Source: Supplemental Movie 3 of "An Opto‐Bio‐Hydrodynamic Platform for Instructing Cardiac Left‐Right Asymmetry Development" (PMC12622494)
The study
The authors shine a programmable 1064-nm laser into Kupffer's vesicle, the left-right organizer of living zebrafish embryos mounted in agarose. They either focus it on a cilium (direct trapping) or on the ciliated cells, which they call hair cells (indirect regulation), and examine cilia motion, fluid flow and heart position.

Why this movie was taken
It belongs to the indirect part, where the beam is aimed at the hair cell and not at the cilium. The cilium is one that turns clockwise before the laser. Single grey-scale transmitted-light view, 60x water objective; no fluorescent marker is mentioned. The black arrow marks the cilium; printed text gives laser off or on. Cilia here average 6.5 µm long and 0.6 µm wide, turning about 2 to 22 times per second. The label says speed X1 (real time); no clock or scale bar is visible. Exact stage, strain and laser power are not stated for this movie.

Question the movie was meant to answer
Does the motion of the marked cilium differ between laser off and laser on, and if so, how?

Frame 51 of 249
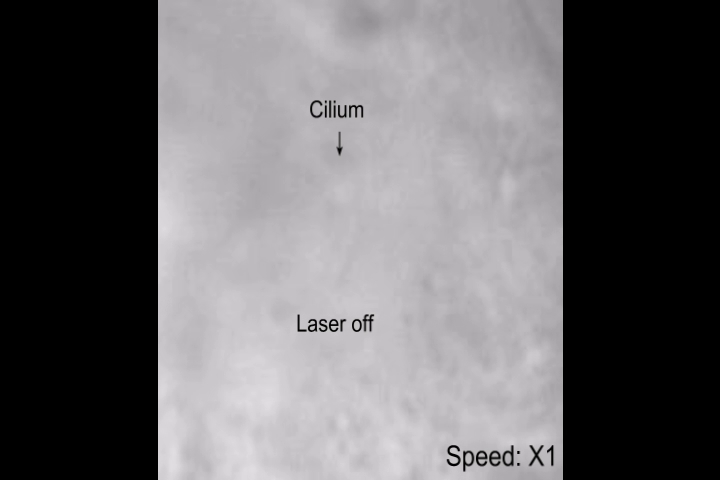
The marked cilium belongs to Kupffer's vesicle, a fluid-filled sac lined by epithelial cells that typically carry one motile cilium each. From other work, dynein motors slide the microtubule doublets of the axoneme, using ATP, to bend the shaft and drive it round. Many such cilia, tilted and unevenly distributed, together push a directional flow. Cells lining the vesicle respond to that flow, with calcium signals on the left, and *dand5* falls there, freeing Nodal signalling to set heart position.

The beam will target the ciliated cell (the authors' "hair cell", not an inner-ear hair cell), so any change in beating would probably pass through the cell, by warming or altered calcium or ATP supply, rather than through optical force on the shaft. Stray light or heat reaching the cilium remains an alternative. At this scale viscosity overwhelms inertia, so a cilium stops almost at once if its motors stop working, and motion reports motor activity closely.

The system is now in its unperturbed state, labelled laser off. Unstained tissue gives only weak refractive contrast, and I cannot resolve a distinct shaft at the arrow. The clockwise turning is therefore known from the background; one still cannot show rotation, its direction or its rate.

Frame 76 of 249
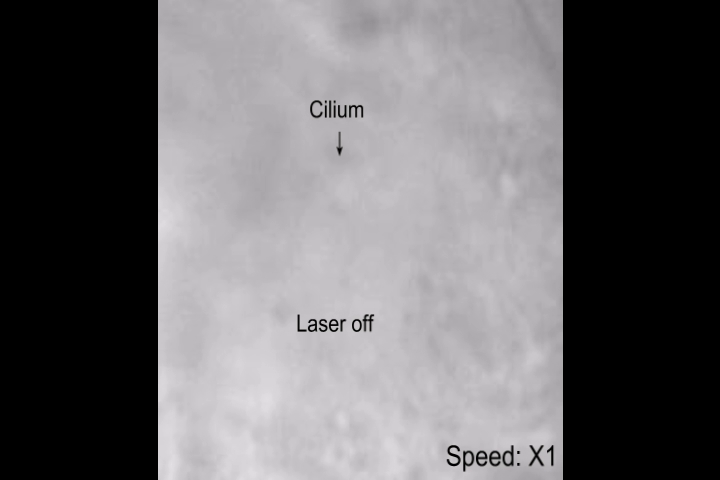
The marked cilium is turning while the laser is off. Its shaft is faint but returns to the same positions in order: rooted a little more than one shaft length beyond the arrow tip, it leans to one side, arcs over as a long curved shaft to the other side, then comes back short and dark, probably because it points nearly along the line of sight. That is a tilted cone seen obliquely, and the order is clockwise as recorded. The short, dark phase comes round every 7 to 10 frames, about 3 turns per second at 25 frames per second, near the slow end of the range given for these cilia.

The sharp shaft in single frames means each exposure is brief compared with a turn. The rate assumes that no whole extra turn hides between frames, which the stated range and direction support. In other work Kupffer's vesicle cilia typically run near 30 turns per second (PMC9816872), so this axoneme is probably working well below what its dyneins can do. The surrounding cells keep their positions, as expected when epithelial remodelling takes minutes.

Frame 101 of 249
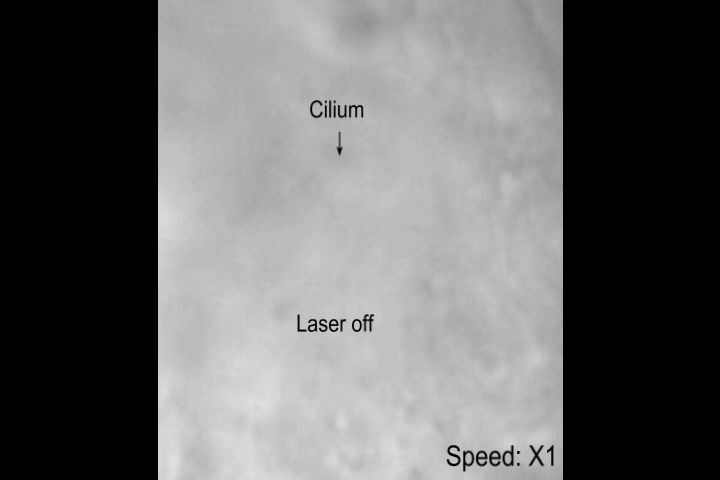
The cilium keeps turning clockwise with the laser off, and its rhythm wanders: the short, dark phase of the shaft returns after 8 frames, then 6, before slowing again. The average is about 3.2 turns per second at 25 frames per second, slightly faster than in the previous second. Dyneins switch in groups along the axoneme, and their timing depends on ATP supply, calcium and load, so a single cilium need not keep strict time. Flow from neighbours may also push on it.

This spontaneous wandering is the yardstick for the laser: a later change must exceed roughly a fifth of the rate before it means anything. The tissue is almost motionless, so the wander belongs to the cilium and not to drift of the embryo.

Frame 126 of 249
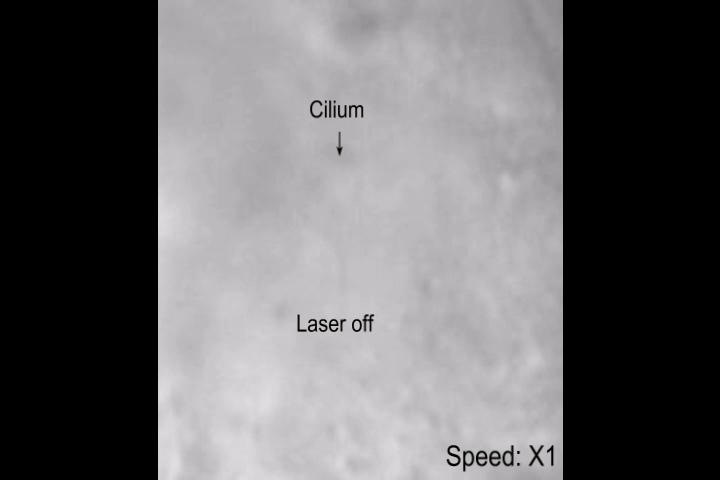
The cilium turns steadily and a little more slowly, once every 9 frames or about 2.7 turns per second at 25 frames per second, still clockwise and still sweeping the same tilted cone. The untreated record is now about three seconds, or some eight turns, enough to show that the cell supplies its dyneins with ATP through many cycles without a trend up or down.

The marked cilium is not alone. Two to three shaft lengths away, one place on either side of it flickers with its own steady rhythm, about 0.4 of a cycle per frame, and at the clearer one a faint curved shaft recurs. These are probably neighbouring cilia turning several times faster. Their rhythm is close to the limit of what this frame rate can follow, so it could be about 10 turns per second or about 15. Different rates side by side mean that each axoneme keeps its own pace, so neighbours can serve as an internal comparison when the beam arrives.

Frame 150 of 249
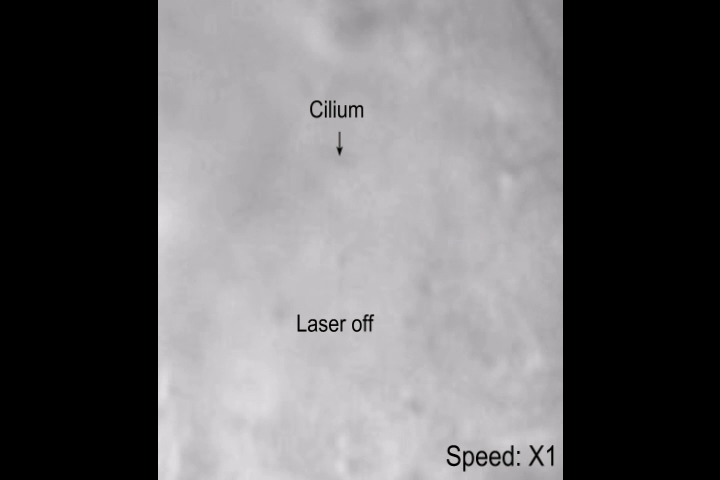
The cilium continues clockwise at about 2.8 turns per second, close to its rate a second earlier, as the untreated period ends. The thin dark trace beyond the arrow tip is the marked cilium itself, caught at successive positions of its cone: long and curved on the way across, short and dark on the way back. The baseline is thus about eleven turns in four seconds, mean 2.8 per second, wandering between about 2.5 and 3.4 without a lasting trend.

The two faster neighbours hold their own rhythm. In the tissue beside the vesicle's smoother area, a dark granule has shifted by roughly a quarter of a shaft length over the past two seconds and grown darker as it settles. Cell contents or focus therefore move a little even without the beam, and small granule movements later need not be a response to it.

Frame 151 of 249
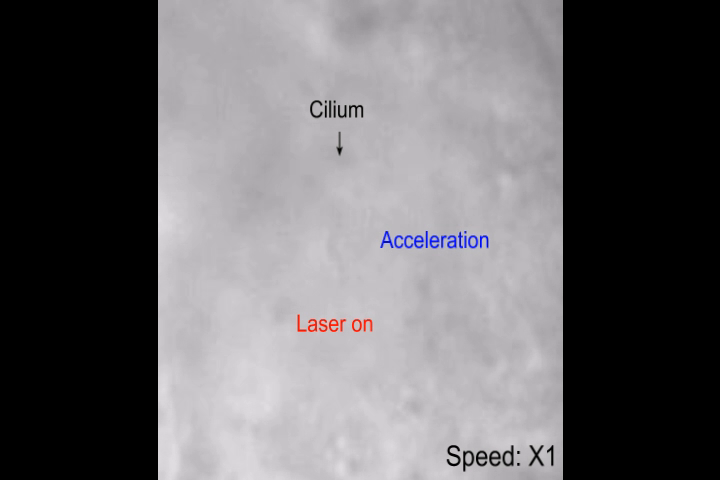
The ciliated cell now enters the laser-on state, and the authors' label "Acceleration" gives their reading of what follows. The cilium passes through the switch in the short, dark phase of its turn, with no jump in position and no break in the surrounding tissue, so the same turn simply carries on. One frame is only about a ninth of a turn at the rate so far, too little to show any change in speed.

If the cilium does speed up, mild warming is a plausible cause: water absorbs some 1064-nm light, and warmer dyneins usually cycle faster. Altered calcium in the cell could also change the beat, though the movie reports neither temperature nor calcium. The surrounding cells show no abrupt contraction or swelling, so there is no sign of gross damage at the switch, although slower injury would not show yet.

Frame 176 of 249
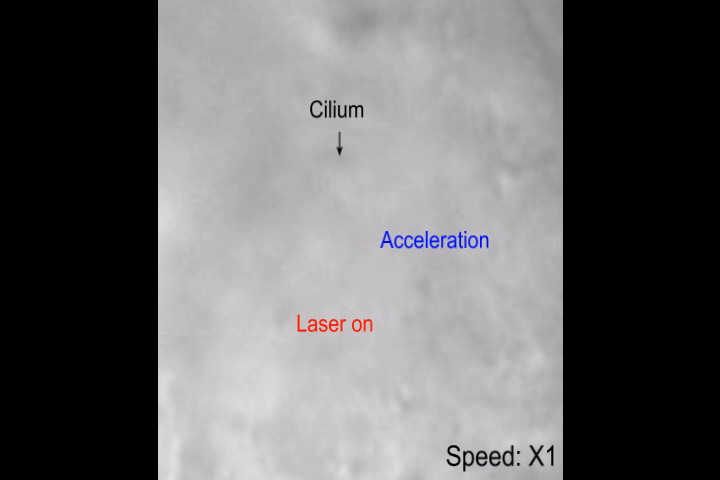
The cilium speeds up as soon as the beam is on. Before the switch a turn took about 9 frames; the first turn under the laser takes 6 and the next two 5 each, so the rate settles near 4.5 turns per second at 25 frames per second, about 1.6 times the baseline and beyond its spontaneous wander. The direction stays clockwise and the cone keeps its width, so the dyneins seem to cycle faster without a visibly different bend.

The rise comes within the first turn or two, about a quarter to half a second. A focused 1064-nm beam warms water to near steady state in about a millisecond (PMC5700206), so warming is fast enough; calcium entering or released beside the ciliary base could be too, so the delay does not decide between them.

The two neighbours also shift rhythm in this interval, from about 0.4 of a cycle per frame to about 0.44 and 0.5. Their true change is uncertain so near the sampling limit, but the beam's influence is probably not confined to the targeted cell. Spreading heat or fluid coupling could carry it.

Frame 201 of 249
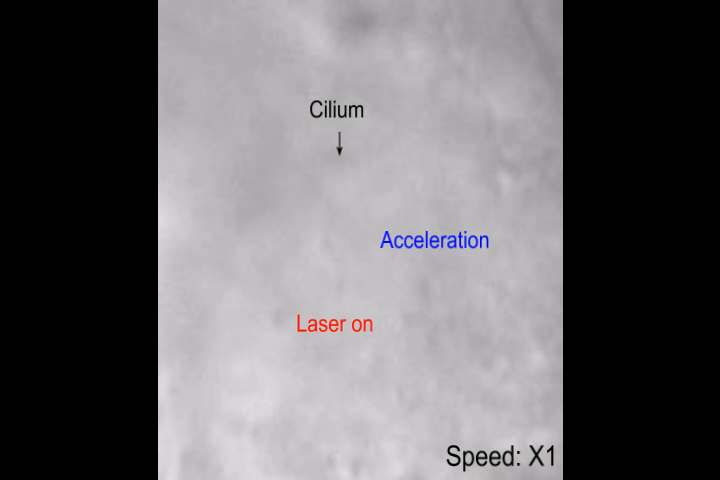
The cilium turns faster still, about 5.5 times per second at 25 frames per second, roughly twice its untreated rate. The short, dark phase now comes round every 4 to 6 frames, and the shaft positions still follow one another clockwise around the same cone. The response therefore has a sudden first step and a slower climb over the next second or so. The climb could reflect continued warming of the surrounding tissue, or a slower change inside the cell such as calcium, cyclic AMP or ATP supply; the movie measures none of these.

Because viscosity dominates at this scale, a cilium that keeps its cone and doubles its rate should drive nearby fluid about twice as fast, though no tracer shows that flow. The power needed would rise about fourfold, so the dyneins are probably burning ATP considerably faster. The neighbouring cells keep their outlines apart from a slow drift of the tissue that began before the laser.

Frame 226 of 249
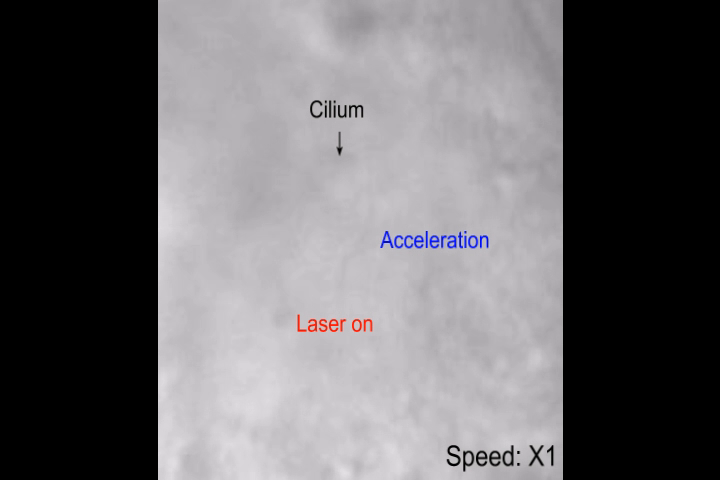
The cilium holds its raised pace, about 5.5 turns per second at 25 frames per second for most of this interval, and quickens again toward its end. The slightly curved trace beyond the arrow tip is its shaft in mid-sweep, and positions from frame to frame still run clockwise. Turns vary from 3 to 5 frames, so the rhythm wanders under the laser much as it did before it, only around a higher mean. That suggests the axoneme's own timing is intact and its motors are simply running faster.

Away from the cilium, a dark spot strengthens, stays in place for perhaps half a second, then fades. It lies where a dark granule had settled before the laser came on, so it is probably the same granule or its neighbour passing through focus and not a response to the beam.

The neighbouring cells neither bleb nor shrink. The faster beating therefore occurs in cells without visible gross injury, though intact outlines cannot exclude subtler stress.

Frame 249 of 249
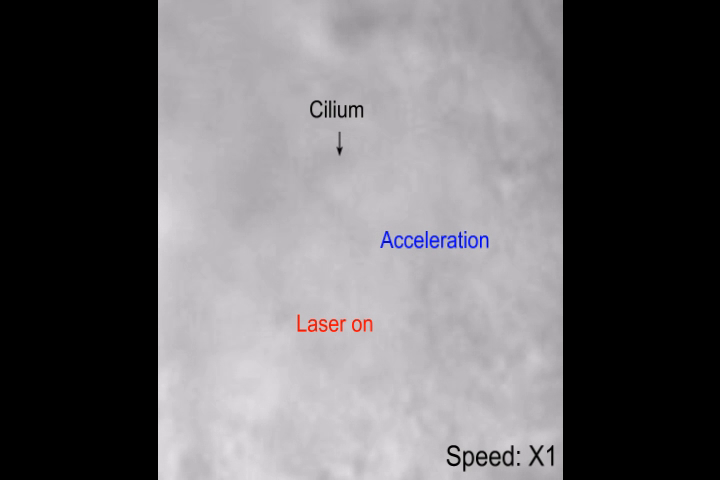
The cilium is at its fastest as the movie ends, with turns taking 3 to 4 frames, about 6.5 per second at 25 frames per second and roughly 2.3 times its untreated rate. At about four samples per turn the path is coarser, but the order of positions is still clockwise. The rate has not levelled off after some four seconds of exposure, so whatever drives the dyneins is still building up.

Warming alone may not be enough. Reported heating in 1064-nm traps is about 1 to 4 °C per 100 mW (PMC5700206), and motors typically double or triple their rate per 10 °C, so that much warming would give well under a doubling. Stronger heating or a signal within the cell could supply the rest, but laser power and temperature are unknown here.

Neighbouring cells keep their outlines, so no gross injury appears within these seconds. The recording stops with the laser on, so whether the beat would return to baseline, as expected for brief warming but not for lasting damage, remains untested here.

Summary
Kupffer's vesicle uses motile cilia to make left-right asymmetry. From other work, axonemal dyneins burn ATP to rotate each cilium, the cilia together push a directional flow, and lining cells respond with calcium signals and lower *dand5* on the left, which frees Nodal to set heart position.

Frames 1–50 are a title card. In frames 51–150 (about 4 s at 25 frames per second, assumed because no clock is shown) the laser was off and the marked cilium swept a tilted cone clockwise, about eleven turns at a mean of 2.8 per second, wandering between about 2.5 and 3.4. In frames 151–249 (about 4 s) the laser was on, aimed, according to the background, at the ciliated cell. The cilium sped up within a turn or two to about 4.5 turns per second, then climbed to about 5.5 and finally about 6.5. Direction and cone width did not visibly change, so its dyneins probably cycled faster and it should have driven nearby fluid faster. The movie reports no temperature, calcium or flow. Apart from slow drift and some granule movement, both present before the laser, the tissue showed no gross change.

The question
Yes, the motion differs. The marked cilium turns faster with the laser on: 0.11 turns per frame in frames 51–150, 0.18 in 151–175, 0.22 in 176–225 and about 0.26 in 226–249, that is 1.6 to 2.3 times baseline, beyond its spontaneous wander. It turns clockwise throughout. This supports the authors' "Acceleration" label. The ratios do not depend on the assumed frame rate. They do assume that no whole extra turn hides between frames; at 25 frames per second, the stated 2 to 22 turns per second and clockwise direction exclude that. It is one cilium, with no sham switch and no laser-off recovery, so the timing implicates the laser but does not prove the cause. The companion movies fit an effect of light: in Supplemental Movie 5 another cilium's apparent rate rises from 0 to 120 mW, and in Supplemental Movie 4 an anticlockwise cilium ends up turning clockwise.

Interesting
1. The speed-up has two parts, a step within about half a second of frame 151 and a slower climb to the end. The step could be heating, which is complete in milliseconds near a focus (PMC5700206), and the climb a slower cell signal or warming of more tissue. Confidence is high in the two parts and low in the causes. A calcium reporter and a temperature-sensitive dye recorded together, with power steps and a laser-off period, would separate them.

2. Two probable neighbouring cilia, two to three shaft lengths away, also changed rhythm when the laser came on, from about 0.4 of a cycle per frame to about 0.44 and 0.5. This could mean that heat or flow spreads beyond the targeted cell. Confidence is high that the rhythms shifted, but low on the true size or direction, since they are near the sampling limit. A change in recording speed is less likely, because the apparent shifts do not match one common factor. Recording at several hundred frames per second, with the beam placed at different distances, would test it.

3. The same kind of light reverses an anticlockwise cilium in Supplemental Movie 4 but only speeds up this clockwise one. Simple warming predicts faster beating, not reversal, so the cell may also be changing how its dyneins are coordinated, perhaps through calcium. Confidence is moderate in the contrast and low in the explanation. Uniform warming of the whole embryo without the laser, and the laser with calcium entry blocked, would test it.

